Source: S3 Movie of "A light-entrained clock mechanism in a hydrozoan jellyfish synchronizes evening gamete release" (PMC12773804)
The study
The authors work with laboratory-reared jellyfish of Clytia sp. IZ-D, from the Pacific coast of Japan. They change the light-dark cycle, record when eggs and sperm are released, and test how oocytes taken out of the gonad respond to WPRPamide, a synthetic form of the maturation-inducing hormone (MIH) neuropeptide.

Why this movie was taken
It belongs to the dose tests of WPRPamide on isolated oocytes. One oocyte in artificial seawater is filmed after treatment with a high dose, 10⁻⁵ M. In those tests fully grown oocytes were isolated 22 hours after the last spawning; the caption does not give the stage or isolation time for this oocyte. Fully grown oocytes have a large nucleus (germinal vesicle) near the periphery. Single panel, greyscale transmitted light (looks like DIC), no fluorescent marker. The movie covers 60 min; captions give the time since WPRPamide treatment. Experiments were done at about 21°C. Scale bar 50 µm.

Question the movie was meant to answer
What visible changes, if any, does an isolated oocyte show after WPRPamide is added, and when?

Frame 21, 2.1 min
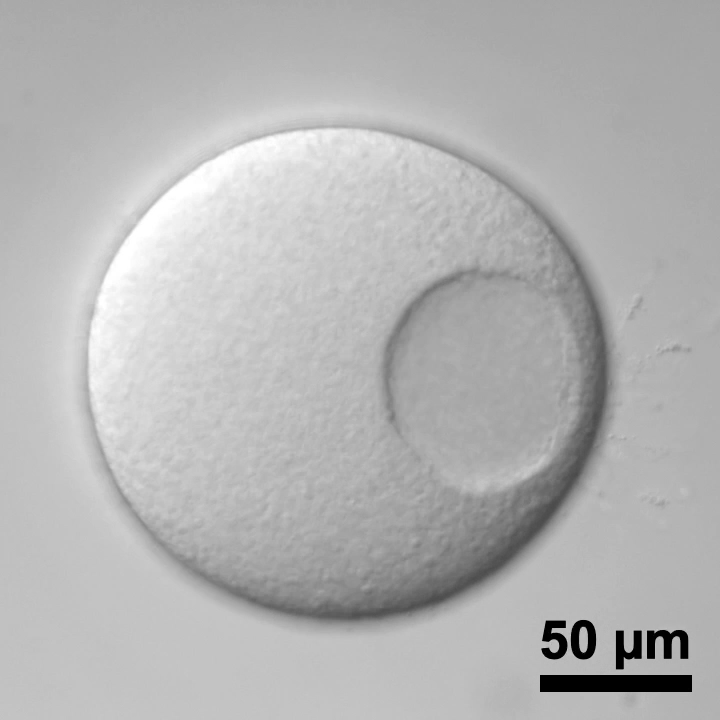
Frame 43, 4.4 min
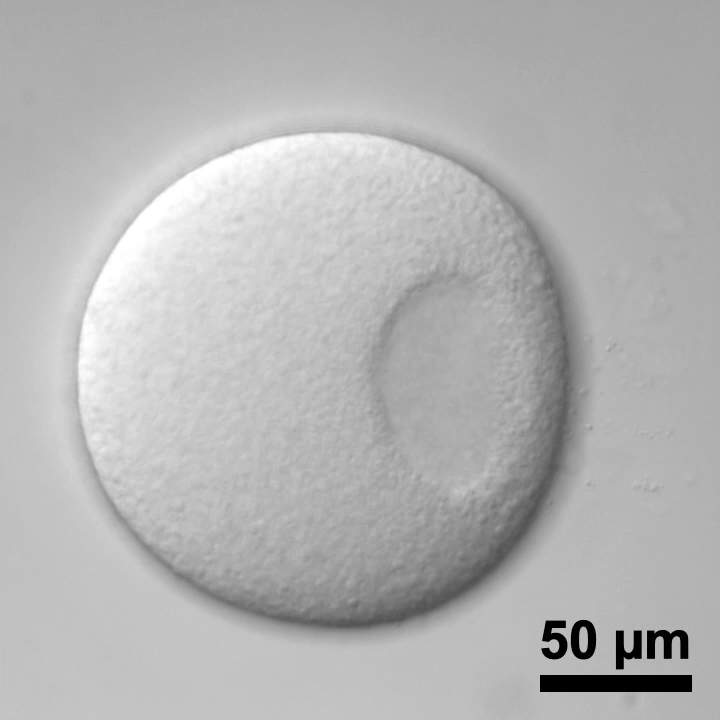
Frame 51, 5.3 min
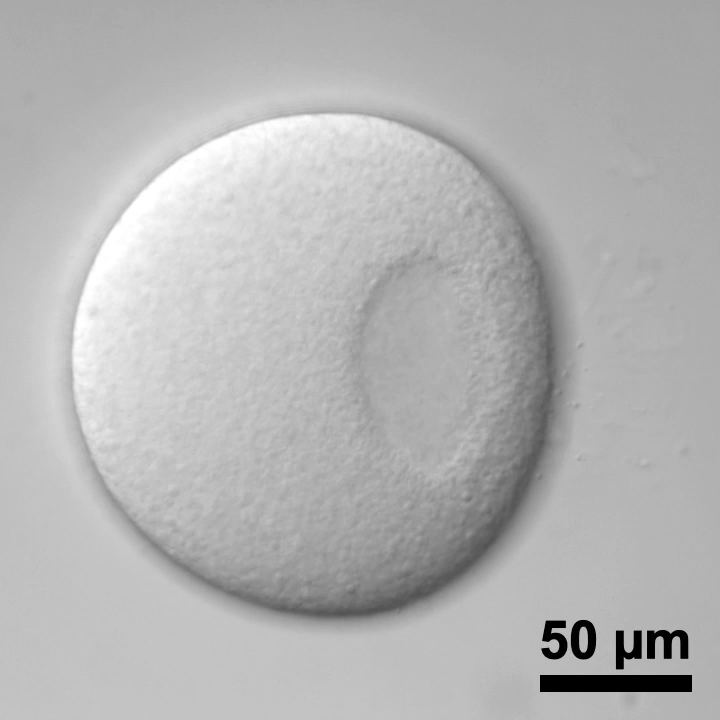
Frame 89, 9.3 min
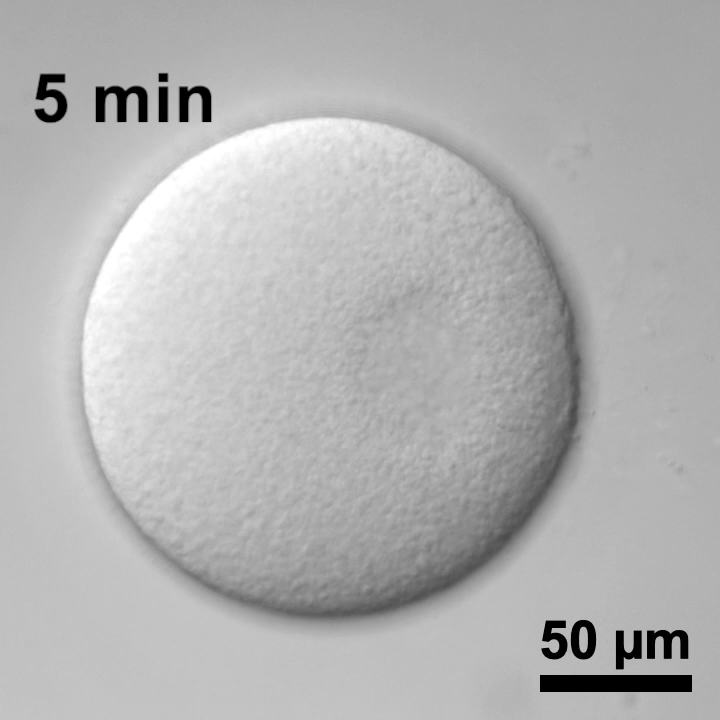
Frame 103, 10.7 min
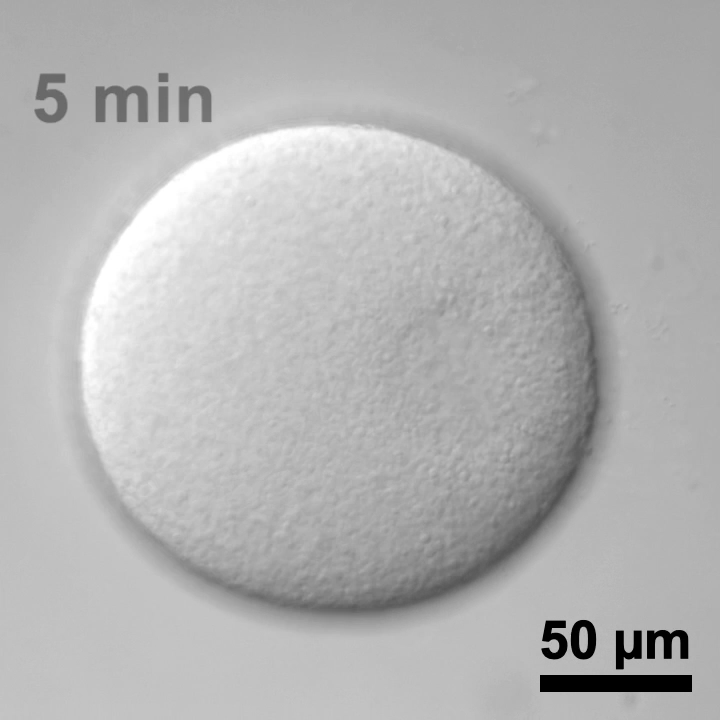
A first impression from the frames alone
Germinal vesicle breaks down asymmetrically: granules invade from the animal side while the interior-facing border stays smooth longer. Seen: at 3.4 min the nucleus is bounded all round, with a thin cytoplasmic layer toward the animal pole. At 4.4-5.3 min the animal-facing edge is rough and a granular layer about 20-26 µm thick lies there. The interior-facing border is still a smooth, fading curve until about 6.8 min. The nucleus narrows only along the animal-vegetal axis (about 62 to 43 to 38 µm) and keeps its length of about 72 µm. Inference: the envelope may lose its barrier first where it faces the cortex, so that yolk enters there, rather than failing evenly. A trigger concentrated near the animal cortex, or mechanical stress from the animal surface drawing inward, could cause this. The background says only that the nucleus is peripheral and does not describe polarity of breakdown.

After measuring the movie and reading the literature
Jellyfish egg nucleus shrinks from one side
In the one maturing jellyfish egg cell filmed, grainy material replaced part of the nucleus mainly from the side nearest the cell surface for about two minutes, but the opposite nuclear edge had already begun to fade and the cell and the focus changed at the same moment, so the movie does not show that the nuclear envelope failed first near the surface.

What cannot be tested comes first. The movie follows one oocyte in one optical plane without a permeability marker, and neither other movie opened shows breakdown at usable magnification. Where the nuclear envelope first fails, and why, is therefore untested.

The first reader proposed that the nucleus breaks down from the animal, cortex-facing side while the interior border stays intact longer. In 1 of 1 oocytes, granules do replace nucleoplasm mainly from the animal side, but only for part of the event. The 575 frames hold 77 distinct images. The granular layer is 16-18 um thick to f42, then 25, 30 and 34 um by f64. The clear core narrows from 39 to 24 um while its length changes little. Measured from the cell centre, the animal boundary moves in about 23 um and the interior boundary about 8 um.

The envelope evidence does not support a cortex-first failure. The interior-facing line loses half its contrast by f42, before the animal layer thickens, while debris sharpness and cytoplasm texture are steady. In the hormone-free S4 oocyte the border shows no such trend, although its weaker sectors fluctuate two- to threefold. The opposite order is not proved either: animal-sector contrast begins rising by f27, and the animal border was rough from the start. The core also narrows from the interior side before f42 and again after f79.

Two other changes fall in the very image step when the layer begins to thicken. The oocyte flattens, its width-to-height ratio going from 1.06 to 0.96, then 0.92, and recovering by f109. Focus or height also shifts, blurring the debris and the animal edge. Part of the thickening may be cytoplasm brought into the plane.

My reading is general envelope weakening followed by collapse during a brief flattening that brings granular cytoplasm in from the animal side. The sequence is seen; the mechanical link is inference.

The paper scores breakdown by time and percentage. The one isolated-oocyte still in Fig 5B looks compatible, without comment; the in-ovary still is uninformative. The nearest known result is starfish, where envelope weakening is followed by rupture spreading from the nuclear equator; surface flattening is known there at polar body formation. Passages read on Clytia give no polarity of breakdown. What is left as new is a direction of granule advance in one cell: modest, and in need of a dextran test in several oocytes.

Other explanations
(a) Barrier fails first on the cortex-facing side (first reader), about 15%. FOR: granules advance mainly from that side at f42-f64; animal-sector contrast begins to rise by f27; one Fig 5B still is compatible. AGAINST: interior line halves before the layer thickens; the animal edge had no sharp starting state; the core narrows from the interior side both before f42 and after f79. Deciding test, a large dextran with 3D imaging, cannot be run here.
(b) Tilt or focus change bringing cytoplasm over a curved nucleus into the plane, about 25% as main cause. FOR: debris blur and halo at exactly f42->f49. AGAINST: the earlier jump f4->f12 narrowed the core by only 2 um; the clear area shrinks on to nothing over later images. It cannot be excluded as a contributor.
(c) DIC shear, under 3%: boundary displacement does not depend on edge polarity (inference).
(d) Splice or repeated frames, under 2%: regular padding, and change continues over many distinct images.

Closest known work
Nearest: PMC7028370 (opened, passages): starfish oocyte envelope weakens slowly, then ruptures from near the nuclear equator in a wave to the poles, driven by an F-actin shell. Same: two-step, spatially uneven breakdown. Differs: start site, dextran evidence, species. Left as new: only the direction of granule advance, along the animal-vegetal axis, in 1 Clytia oocyte, coinciding with cell flattening.
PMC5636809 (opened, passages): starfish flattening band travels vegetal to animal, reaching the animal pole with polar body formation. Same: meiotic oocyte flattening. Differs: not at breakdown.
PMC7290932 (opened, passages) and PMC7053711 (opened, passages): Clytia hemisphaerica GVBD within about 10-30 min of MIH; the review places the nucleus at the animal pole. No polarity of breakdown in the passages read.
PMC12773804 (source, opened, passages).

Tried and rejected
Texture segmentation of the cell outline followed the halo and was discarded for cell size; only its nuclear contour is used, loosely. Ellipse fits after about f124 are unreliable and unused. Nuclear height from texture profile was noisy (26-53 um before breakdown), so length comes from a check. The contrast search window in the animal sector may include part of the cell edge, so those values are weak evidence in either direction. Splice and repeated frames tested and rejected. Focus tested with debris and cytoplasm texture: does not explain early fading, remains a confound at f42->f49. My earlier wording that the order is the reverse of the reader's was too strong and is withdrawn. Searches without a direct match: checks.

